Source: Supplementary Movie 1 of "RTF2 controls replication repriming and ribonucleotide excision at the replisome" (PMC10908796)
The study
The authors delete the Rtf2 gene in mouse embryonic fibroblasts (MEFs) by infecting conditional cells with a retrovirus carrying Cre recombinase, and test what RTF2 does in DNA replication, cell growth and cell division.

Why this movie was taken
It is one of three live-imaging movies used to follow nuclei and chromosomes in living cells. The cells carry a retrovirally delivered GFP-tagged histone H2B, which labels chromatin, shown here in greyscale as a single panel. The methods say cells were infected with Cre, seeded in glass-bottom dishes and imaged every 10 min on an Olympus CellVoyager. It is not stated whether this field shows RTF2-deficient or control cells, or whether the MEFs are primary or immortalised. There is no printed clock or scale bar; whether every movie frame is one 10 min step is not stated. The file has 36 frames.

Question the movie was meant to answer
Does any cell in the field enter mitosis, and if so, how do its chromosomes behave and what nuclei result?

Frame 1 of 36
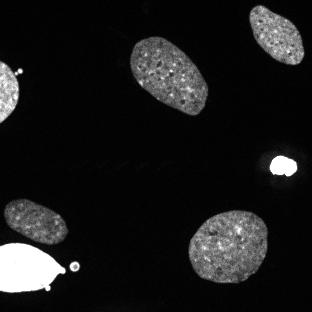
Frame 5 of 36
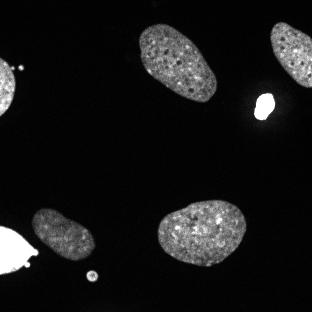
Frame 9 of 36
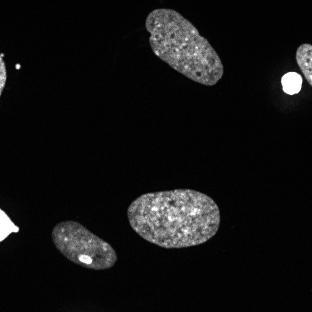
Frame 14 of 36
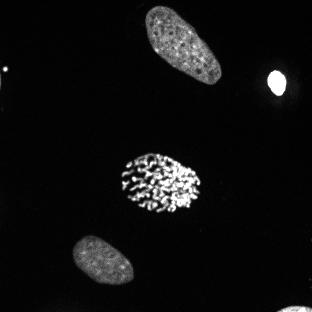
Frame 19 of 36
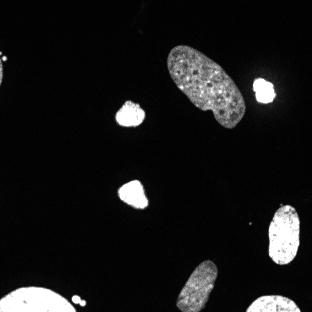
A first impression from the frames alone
A hollow chromatin body leaves a nuclear tip, crosses over a neighbouring nucleus and reappears at the tip. Seen: in frame 36, which most likely precedes frame 1, the ring-like body seems joined to the tapered tip. It is separate in frames 1 to 6, elongates in frame 7, overlies the dim nucleus in frames 8 to 10, and is gone from there in frame 11, when a similar ring lies at the saturated nucleus's tip. Inference: this could be an interphase bud or tethered micronucleus carried out along a cell process and pulled back, perhaps by microtubule motors or retraction of the process. The dim centre suggests chromatin lining a shell, or saturation limited to the rim. Transfer to the neighbour would be more unusual, but the apparent return argues against it.

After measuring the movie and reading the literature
Stray micronucleus seems to return to its nucleus
In one cell, a small ring of chromatin is left far behind as its bright nucleus moves off, stretches along the line back to it, passes over or under a neighbour's nucleus, and one frame later a matching ring sits at the bright nucleus's tip.

This rests on one event in one cell. Nothing labels membrane, lamina or microtubules, so what holds or moves the body is untested, and its return is inferred across one frame gap.

A very bright nucleus at the lower left carries small satellite bodies, one of them a ring. The file's last frame belongs before frame 1, as in all three movies. There the complete ring already touches the nuclear tip, so budding was not seen.

The nucleus then moves left while the ring stays almost in place. Their separation grows from 11 to 81 px, against a ring width of about 11 px and a neighbouring nucleus about 70 px long. The 'leaving' is therefore mostly the nucleus departing. The ring's dim centre is real, since it persists where no pixel is near saturation.

From frame 6 the ring stretches to an axis ratio of up to about 1.7, within 8 degrees of the line to the nuclear tip. In frames 6-7 this does not follow the neighbour's nearest edge; in frames 8-10 it nearly does, and the neighbour's long axis is close throughout, so the alignment is partly confounded. Over the neighbour's nucleus its signal matches simple addition, not replacement, which fits lying above or below it. In frame 11 nothing bright remains there and a matching ring sits on the bright nucleus's tip. The 74 px step needed is six times any earlier step.

The ordinary reading, about 60% likely, is a micronucleus left in the trailing process of a migrating fibroblast and brought back by retraction; fibroblasts retract tails abruptly (abstract). Against it, no chromatin tether is detected in frames 2-5, although the same test detects the anaphase bridge in Movie 2. A membrane process would be invisible here. Motor transport, debris on a fibre, or two different rings remain possible.

None of 7 micronucleus tracks in the two other movies shows a similar excursion. All movies are Rtf2-/- cells, so no link to RTF2 loss can be tested. The paper reports more micronuclei but not this event, and its figure crops it out. The nearest paper opened shows H2B-tagged micronuclei transferred between cells through nanotubes; here the body apparently comes back instead.

Timing is unsafe: Methods give 10 min per image, while the figure clock implies about 5 min per movie frame. This is a real but single and modest observation; membrane and tubulin labels at shorter intervals would decide it.

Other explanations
1. Microtubule-motor transport of the micronucleus inside the same cell (about 15%). For: inward movement while stretched. Against: most outward separation is the nucleus leaving; the large last step suits retraction. Untested.
2. Extracellular chromatin: debris or a migrasome-like remnant on a retraction fibre (about 12%). For: no cell boundary is visible; a very bright condensed body drifts in the field. Against: steady signal, ring form like Movie 2 micronuclei, matching ring at the tip of origin.
3. Two different bodies, the first leaving focus or the plane (about 9%). For: the identity gap and the 74 px step. Against: coincident disappearance and appearance, similar dim centre.
4. Nanotube transfer attempt into the dim cell, then reversal (about 4%). Against: overlay signal, nothing left in the dim nucleus in frames 11-13.
5. Imaging or splice artefact: rejected, apart from the misplaced last frame.
Interphase budding before frame 1 cannot be tested: no earlier frame shows the tip without the ring.

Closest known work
Nearest: PMC13193222 (passages opened): H2B-tagged micronuclei and DNA pass between adjacent cells through nanotubes, often as cells migrate apart. Same: a micronucleus travels far from its nucleus near a neighbour. Differs: there it is transferred and kept; here a matching ring is back at the original nucleus. What is left as new is one apparent out-and-back excursion.
PMC3206950 (passages opened): interphase nuclear budding with membrane blebs and a chromatin stalk. Differs: no bleb, stalk or budding step seen here.
PMC2851613 (passages opened): time-lapse of micronuclei and buds in HeLa H2B-GFP; no long excursion in the passages read.
PMC7502055 (passages opened): micronuclei mostly persist, some reincorporate, extrusion rare or never; no positional tracking in the passages read.
PMC10881163 (abstract only): fibroblasts abruptly retract a narrow trailing edge, the ordinary motion proposed here.

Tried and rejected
Splice artefact: only the last frame is misplaced. Clipping as the cause of the ring: the centre is dimmer even with no pixel at 250. Visible chromatin tether: absent in frames 2-5, with a working positive control. Uniform field drift: the dim nucleus moves right while the bright one moves left. Displacement of the dim nucleus: the signal fits overlay. Squeezing along the neighbour's edge: poor fit in frames 6-7, not excluded in frames 8-10. Two apparent distances of 72 and 147 px from other main-movie tracks at the left edge: rejected, because their nucleus is cut off by the frame. Identity of a later bright nucleus with two satellites (frames 16-35): cannot be established.

